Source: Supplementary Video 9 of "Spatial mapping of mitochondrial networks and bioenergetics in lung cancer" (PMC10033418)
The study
The authors combine PET imaging, respirometry, 3D electron microscopy and live-cell imaging to study the structure, position and activity of mitochondria in mouse and human non-small cell lung cancer. Part of the work measures how mitochondria move in cultured human tumour cell lines.

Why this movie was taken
It is an example of the live imaging behind the motility measurements, in A549, a human lung adenocarcinoma line; a companion movie shows a squamous line, RH2. No treatment is stated. One panel, labelled "Mitochondrial Motility – A549". For motility assays, cells were stained with TMRE (15 nM, 1 h), a mitochondrial dye, and imaged on a Zeiss LSM 880 Airyscan with a 100× oil objective. Red is therefore probably TMRE-stained mitochondria, but the colours are not explained for this movie; the green signal is not identified. The assay took 10 images 20 s apart; this file has 60 frames, so its real interval is uncertain. No clock or scale bar is visible in the frames supplied.

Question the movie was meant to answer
Do mitochondria in this cell change position over time, and if so, how and by how much?

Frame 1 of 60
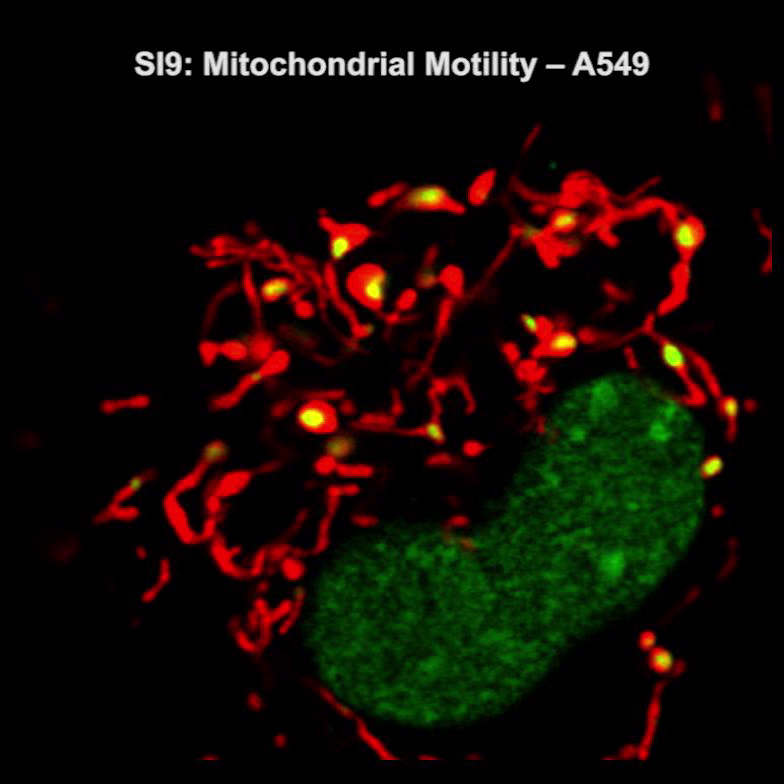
This is one A549 lung adenocarcinoma cell, whose mitochondria pump protons across their inner membrane to drive ATP synthesis. The resulting voltage draws in TMRE, so the stained organelles are probably mitochondria that still hold a membrane potential. In mammalian cells generally, kinesin and dynein carry mitochondria along microtubules, tethers hold them in place, and fusion and fission remodel them. The movie will test how much these organelles change position; a single frame cannot show movement.

At the start, the mitochondria form a mixed population rather than one continuous network. Thin, branched tubules lie among short rods and rounded bodies, most of them gathered on the concave side of the kidney-shaped nucleus, with a few strands skirting its other side. In many cells that indentation houses the centrosome, which could explain the clustering, but no microtubules are labelled here.

A second, unidentified label fills the nucleus and forms compact spots within or against mitochondria, often where a tubule swells into a bulb. That pairing suggests a DNA dye marking chromatin and mitochondrial nucleoids. A549 cells in ordinary culture often carry swollen mitochondria that hold several nucleoids in one matrix, and most of these keep a potential, though a lower one than nearby tubules (PMC7993880). The spotted bulbs here may be such organelles. A stress caused by the dye, or lysosomal or autophagic material in some spots, remains possible.

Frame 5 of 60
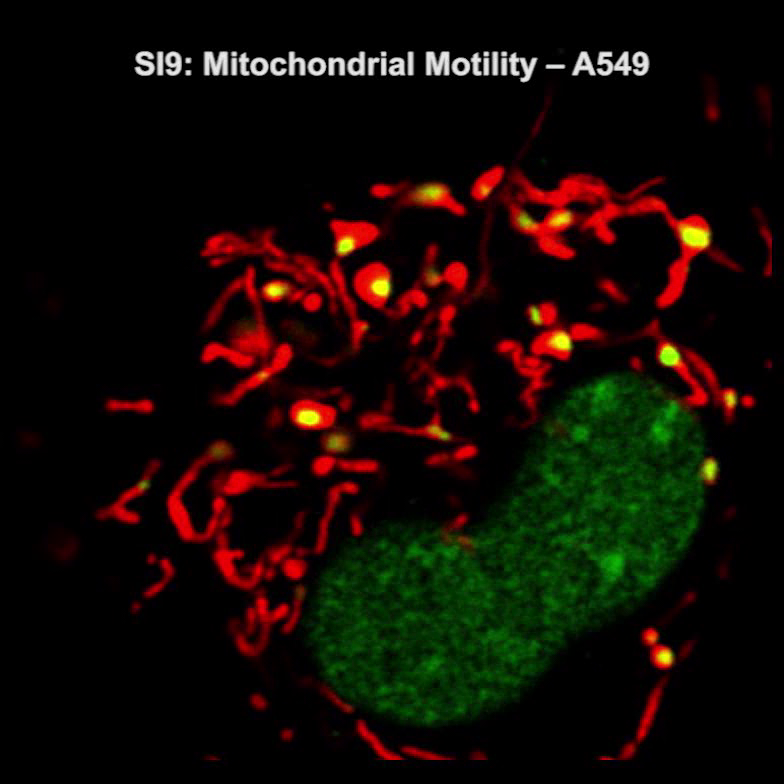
The mitochondrial network is rearranging mainly through its thin tubules, while the swollen, spot-bearing mitochondria stay nearly in place. A fine tubule that began as a diagonal bridge to the cluster near the nucleus's upper lobe loses that attachment. Its free end swings away, and by now it runs up toward the neighbouring rod. A second strand beyond this junction lengthens toward the cell periphery over the first three frames, until its tip runs into the movie's title, and a fine process shoots out of the bulb at the cluster's far end. Such directed growth suggests a motor drawing a thin tubule along a microtubule, as KIF5B does in other mammalian cells (PMC7478960); the swinging bridge could reflect fission or simple detachment, since outer membranes are not labelled.

Nearby, a thicker strand resolves into short parallel pieces, which may be division or tubules sliding apart or through focus. The large bulbs only jostle and change outline, probably because their bulk or tethers resist transport. They stay brightly TMRE-stained, so their immobility does not look like depolarisation, although they are near the top of the display range and a modest fall would be hidden. The nucleus is also steady, so whole-cell drift cannot explain the tubule movements.

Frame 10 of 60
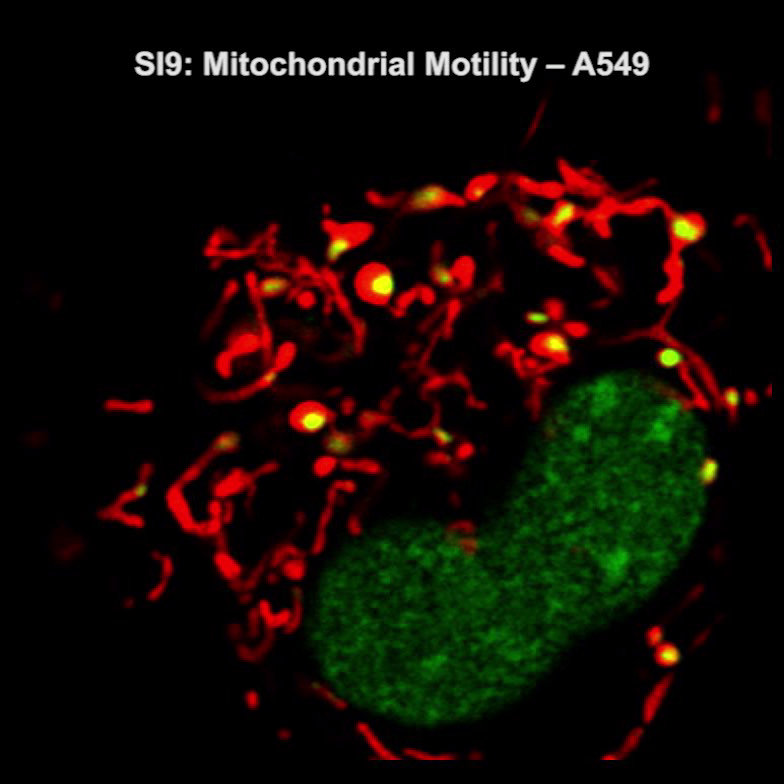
The mitochondria are remaking their connections locally, with little net displacement of the network. The fine tubule that had swung up to the rod at the cell edge fades and is now only faint fragments. The strand beyond it shows no further advance, and its base disappears, leaving an isolated piece; scission, retraction or a slip out of the focal plane could each explain the loss. The fine process on the far bulb has withdrawn, while a thick bud pushes out from the tubule cluster toward the cell edge.

Above the nucleus's upper lobe, a branched tubule puts out a short bud that lengthens late in the interval into a thin link with the rod above. A motor pulling a narrow tubule toward its neighbour is plausible, but contact does not show fusion, since no matrix mixing is measured. Just below, a spot-bearing bulb that had capped a tubule loses its neck and now lies apart as a round body, through scission or a neck dropping out of focus.

Beside the perinuclear bulb, another spot turns from upright to flat and separates from its TMRE-stained partner. It could be non-mitochondrial, or DNA in a mitochondrion with little TMRE signal. The large bulbs still barely travel.

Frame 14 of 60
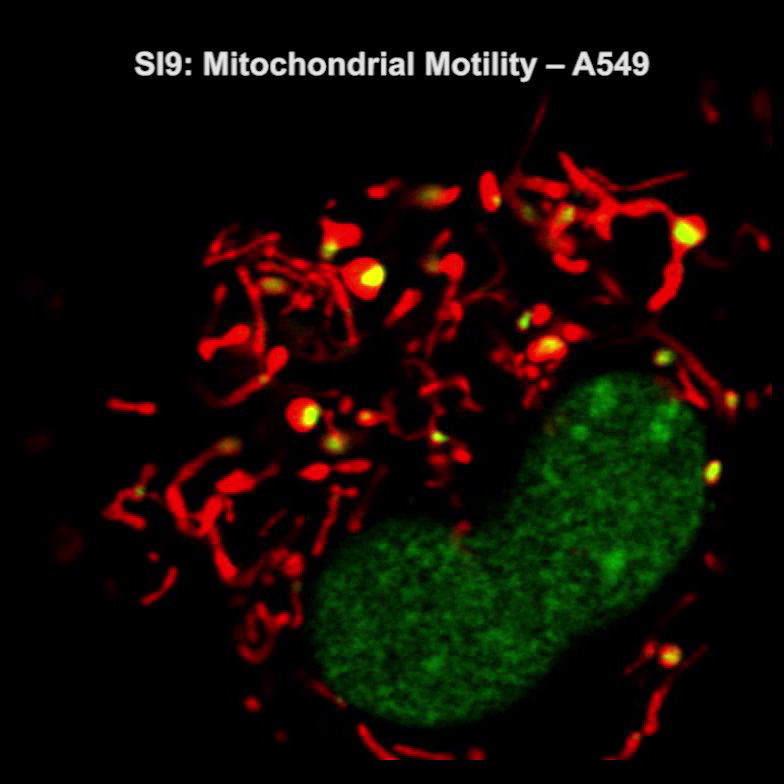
The mitochondria keep changing shape and contacts without any net migration. The large bulb nearest the bundle of thin tubules is drawn into a teardrop, its tip reaching toward the bundle and touching or nearly touching it by the end. Its spot stays on the opposite side. A pull through a narrow tubule would fit, as would early fusion or simple overlap. Beside it, a bent mitochondrion shortens into a straight rod, and at the cell edge another turns upright and separates from its neighbour, while a fine tubule nearby lengthens outward.

The link that had just formed above the nucleus's upper lobe is lost: a gap now separates the rod from the fading branch. This favours a brief contact over stable fusion, though loss of focus remains possible. The round bulb below it dims in both labels together, which fits sinking out of the focal plane better than depolarisation. The opposite happens at the periphery: the isolated strand faintly regains its base, and the fine tubule near the edge rod reappears as a curved thread. Their earlier loss was therefore probably a matter of focus rather than scission.

The spot that had turned flat swings upright again beside a small TMRE-stained body, so it is tumbling, perhaps on a loose tether, rather than being carried away.

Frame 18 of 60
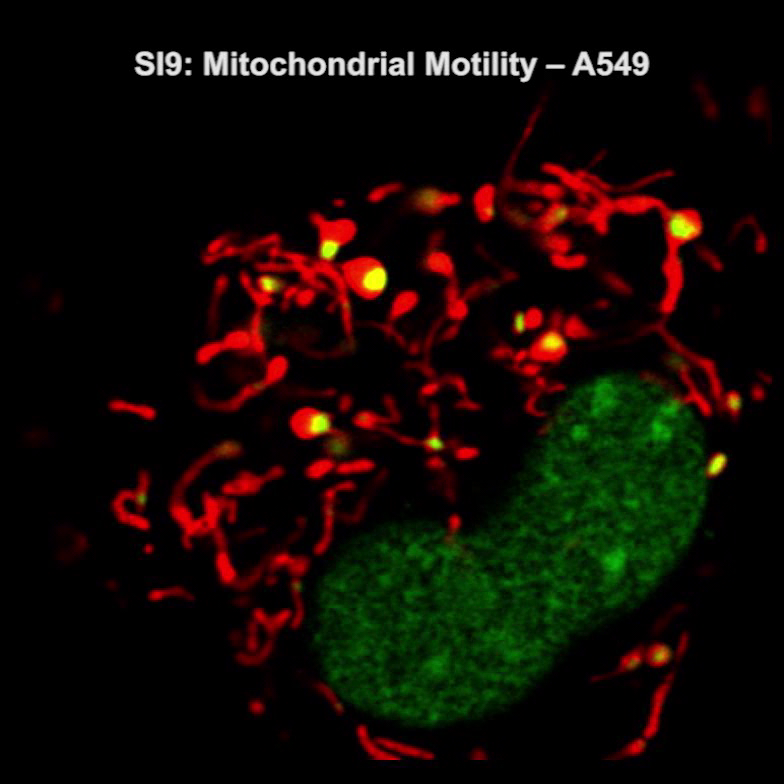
The thin tubules are again doing the moving. From the inner end of the tubule bundle, a new fine process emerges and lengthens over successive frames toward the central branched tubules, nearly reaching them by the end. Such directed growth fits a motor pulling membrane along a microtubule, though an existing tubule rising into focus could look similar. Further toward the nucleus, a bent strand between a small swollen body and a spot-bearing junction becomes straight, as if under tension; its former bend remains as a separate hook, so the connections probably rearranged too.

At the cell edge, a short rod swings from oblique to nearly flat. Beyond the nucleus, a small body beside the spot-bearing bulb rounds up, and a spot becomes visible in it. If the spots are nucleoids, DNA could be moving between compartments, but a change of focus is equally possible. The detached bulb by the upper nuclear lobe shrinks to a faint ghost, its spot and TMRE fading together while the tubule beside it stays sharp, so it has probably left the focal plane. The other large bulbs shift only slightly, and the teardrop bulb stays against the bundle without visibly merging into it.

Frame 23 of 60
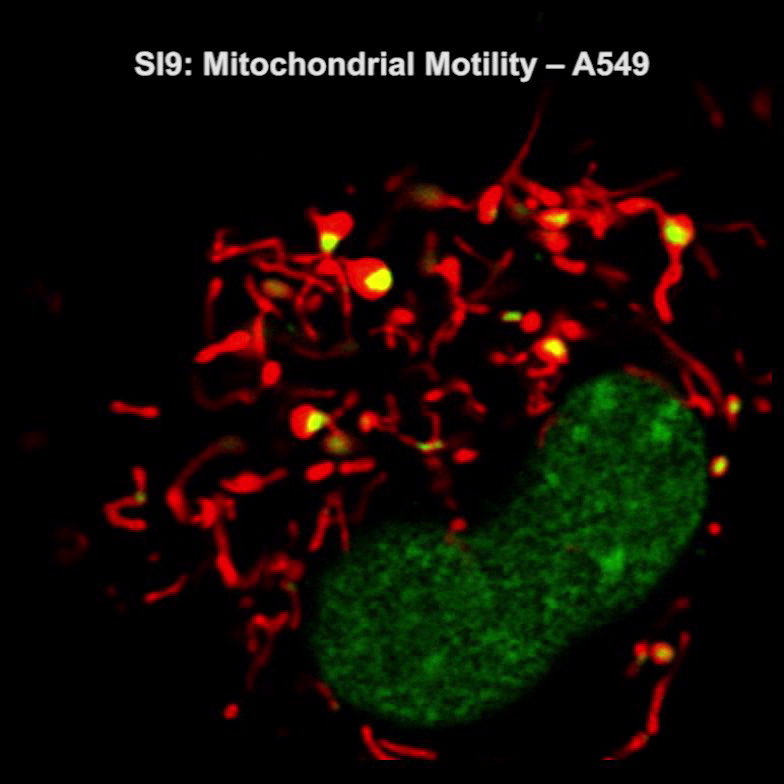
The spot at the strand junction near the nuclear indentation is now being drawn out: it starts compact and over successive frames thins into a streak along the tubule. Because it takes on the tubule's shape, it probably lies inside it, which favours a deformable nucleoid over a lysosome, although rotation of an elongated spot could look similar. The spot beside the perinuclear bulb keeps its shape and swings flat again, consistent with tumbling beside its TMRE-stained neighbour.

The fine process that had reached out from the bundle loses its visible link there. A nearby club-shaped mitochondrion extends a tail toward the remnant and then shortens into a small body with thin branches, so the reach was again short-lived. The central branched mitochondrion puts out or gains a new fine arm, and the forked strand by the lower nuclear lobe opens into a V.

The large bulbs, including the teardrop, keep their TMRE signal and barely travel, so motion remains local remodelling.

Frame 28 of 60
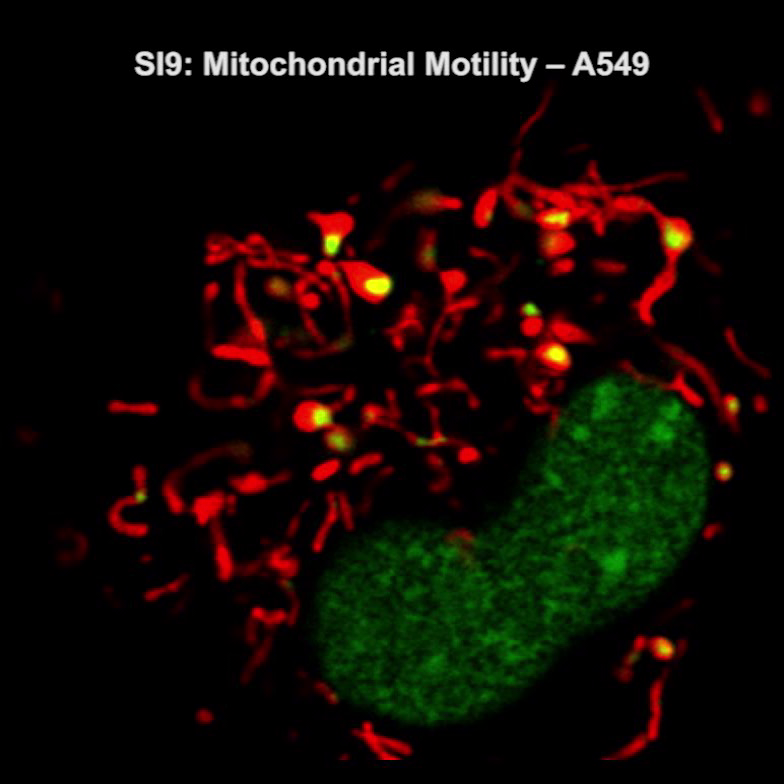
The mitochondria at the inner side of the tubule bundle are reconfiguring into a connected-looking frame. The club-shaped mitochondrion pivots, so that its inner end drops toward the small body below. That body elongates to meet it and then appears continuous with a curved tubule, while a strand running down from the bundle becomes distinct and reaches the same corner. A motor pulling one end of a tethered organelle could produce this pivot. Whether the contacts are fusions remains untested.

A new bulb takes shape under the tubule cluster at the upper edge. A blob there parts from its curved tail early in the interval, leaving the tail as a separate short rod, and then broadens. Scission followed by rounding would fit, though a bulb rising into focus would look similar.

The teardrop bulb narrows further toward the bundle and its spot flattens along the same axis, as if pulled from that side. The junction spot stays a streak along its tubule, which strengthens the case that it lies inside. The tumbling spot stays flat until late, then rounds up above its TMRE-stained partner.

At the periphery, the long fine strand kinks and then bows with little net advance, probably a flexible tubule responding to shifting motor or cytoskeletal forces. The established bulbs still hold their positions and TMRE signal.

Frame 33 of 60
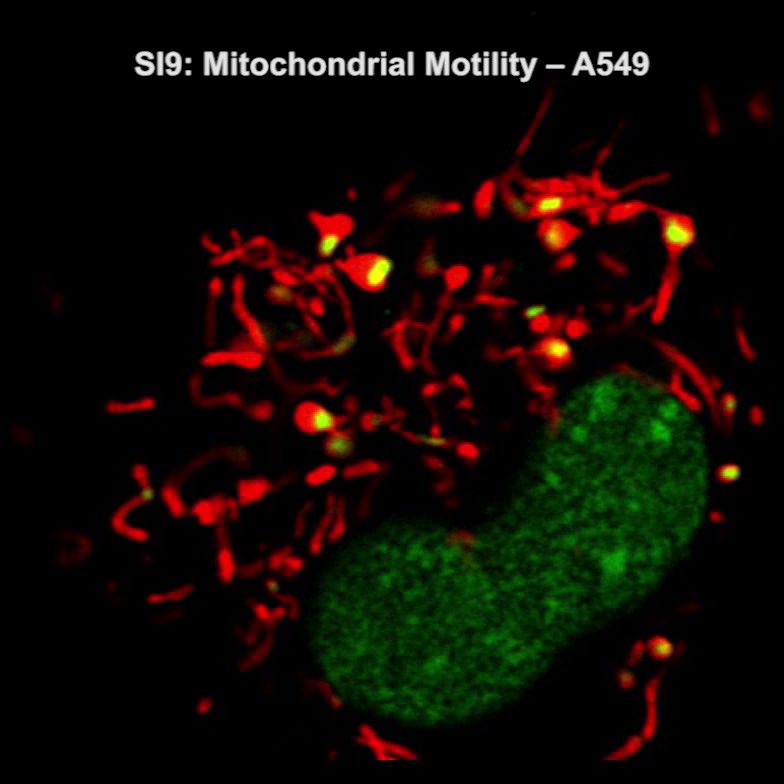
The mitochondria keep swapping contacts, and the frame on the inner side of the bundle partly comes apart. The curved tubule swings down from the corner it had joined and now ends in a small rounded body, so that link was brief or not a lasting fusion. The strand from the bundle still turns the same corner.

New reach appears elsewhere. At the cell's upper edge, a short bud on the tubule cluster lengthens into a fine process toward the periphery, as a motor pulling membrane outward would do. In the centre, the small star-shaped mitochondrion drops a leg, then sends an arm that meets or overlaps the branched tubule, whose own side arm lengthens. Above the streaked junction, the arched strand breaks into separate pieces, through fission or loss of focus.

The new bulb under the cluster gains a spot, which brightens over successive frames from almost nothing while TMRE stays strong. If this is DNA, a nucleoid may be moving or gathering within the bulb, or the bulb may be turning to bring it into view.

The teardrop bulb draws in toward a rounder outline, and its spot tilts upright. This fits eased tension on the bulb, though rotation of the whole organelle would look similar. It barely travels and keeps its TMRE signal.

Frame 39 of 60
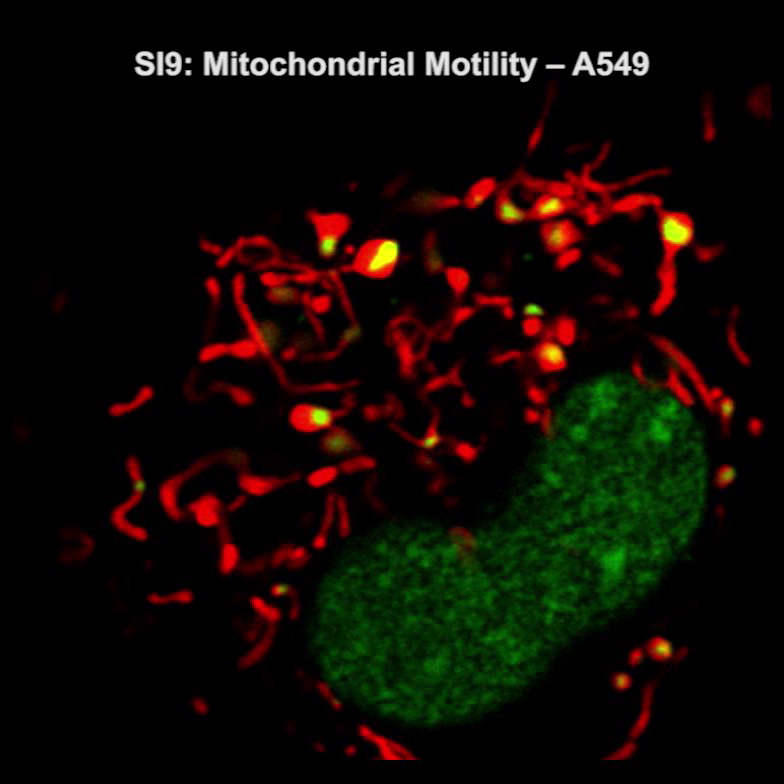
One of the bulky mitochondria now moves as a unit. After several nearly still frames, the teardrop bulb shifts away from the tubule bundle late in the interval, and its spot broadens into an oblique wedge with it. A thin strand still spans the gap to the bundle, which supports a physical tether over chance overlap, though not necessarily a shared matrix. The displacement is short, about a third of a bulb width, so large size slows transport rather than preventing it.

The streaked junction spot rounds up again as the strand kinks and its link to the neighbouring small body becomes too faint to follow. Recoil after lost tension would explain this and fits a deformable nucleoid inside the tubule.

In the centre, the long strand parts from its knob and joins or overlaps the neighbouring side arm, another partner swap. At the upper edge, the process that had just reached outward shortens again. The older, longer strand beside it gathers a bead, and its base thins until it is barely visible, through outward pull, scission or loss of focus.

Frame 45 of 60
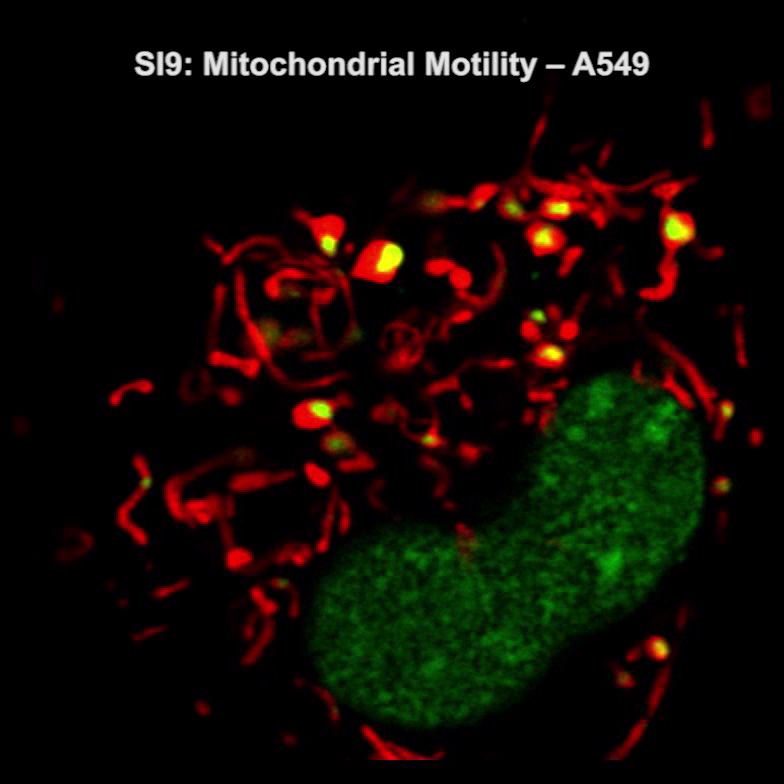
The branched tubules in the cell centre are swapping partners again. A side arm that lay nearly flat forks midway through the interval, then swings up into a long curve toward the cell edge. A motor pulling the free end would fit, though a second tubule may have taken over where the first faded. The branched body it came from curls into a loop, while the club-shaped mitochondrion beside it gains a short arm on its other side. Below, two separate strands become one continuous-looking tubule reaching toward the perinuclear bulb, through fusion, contact or overlap.

Inside the tubule bundle, a thick straight tubule bends over successive frames into a hook around a faint spot, so even the stouter mitochondria are pliable.

At the upper edge, the long beaded strand regains its visible base at once, so its gap was not lasting scission; lost focus is more likely. The shorter process beside it does the reverse, separating from the cluster as a small fragment. Beyond the nucleus, a thin mitochondrion lengthens and straightens along the nuclear side.

The teardrop bulb makes no further net retreat, so its earlier step was not the start of sustained transport. It and the other large bulbs retain TMRE.

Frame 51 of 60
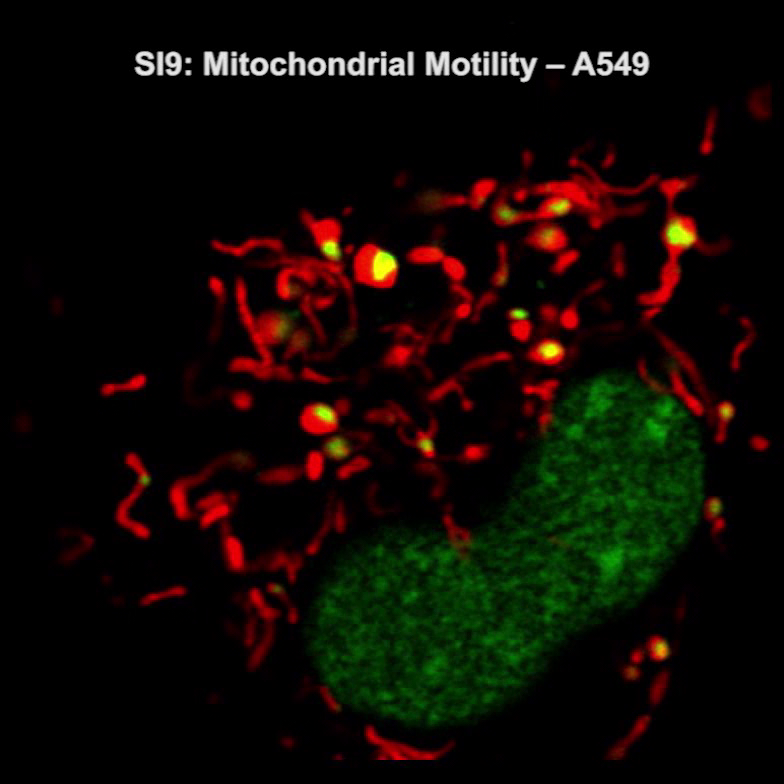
The long strand at the upper edge draws back toward the tubule cluster. Its outer part fades first, then its bead slides inward over successive frames until little more than the bead remains. Because the bead itself travels, retraction fits better than loss of focus alone. The strand's outward reach was therefore not permanent.

The teardrop bulb is losing its pointed tip: it holds its shape through the first few frames, then rounds up as its spot turns upright. Release of a pull from the bundle would fit, as would rotation of the whole bulb, and it again barely travels. The perinuclear bulb also becomes rounder, with no visible loss of TMRE in either.

The long curved arm in the cell centre breaks early, leaving a short outer piece with a faint spot. Fission could have separated it, though it may equally support the earlier idea that two tubules only overlapped. Nearby, the looped mitochondrion uncurls into thin arms around a compact body.

At the bundle's outer corner, a short fragment and an arched strand come to form one continuous-looking tubule. On its inner side, the long strand running down from the bundle breaks at its corner, while a round body with a faint spot becomes distinct beside it. Contacts keep changing without migration of the network.

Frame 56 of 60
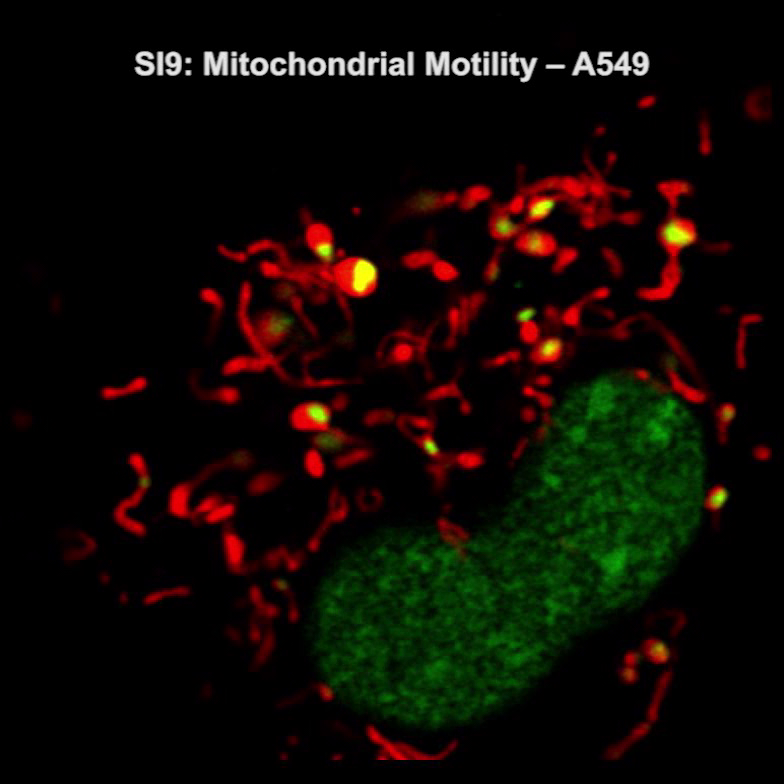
A small TMRE-stained fragment makes this interval's clearest directed movement. At the cell's upper edge, a fine process reaches outward midway through; a fragment at its tip then advances about half a large-bulb width per frame and ends as a separate short rod, leaving a second small bead behind. An outward motor, perhaps kinesin, is likely, with scission or thinning of the tether freeing the piece, though a link below focus could persist.

The teardrop bulb drifts back by roughly half its width until it abuts the bundle, reversing its earlier retreat, while the coiled tubule there loses its shape and strands converge on the bulb. The nucleus stays still, so this is local movement, consistent with a shortening tether or cytoskeletal pull. On the bundle's inner side, the strand that had broken at its corner looks continuous again, so that gap was brief.

In the centre, the looped mitochondrion's arms curl again around its compact body, and the long strand below separates into shorter pieces through fission or lost overlap. The junction spot stretches obliquely beside a newly opened loop, again following its tubule. The perinuclear bulb becomes oval once more, so its rounding was reversible. All these bulbs remain visibly stained with TMRE.

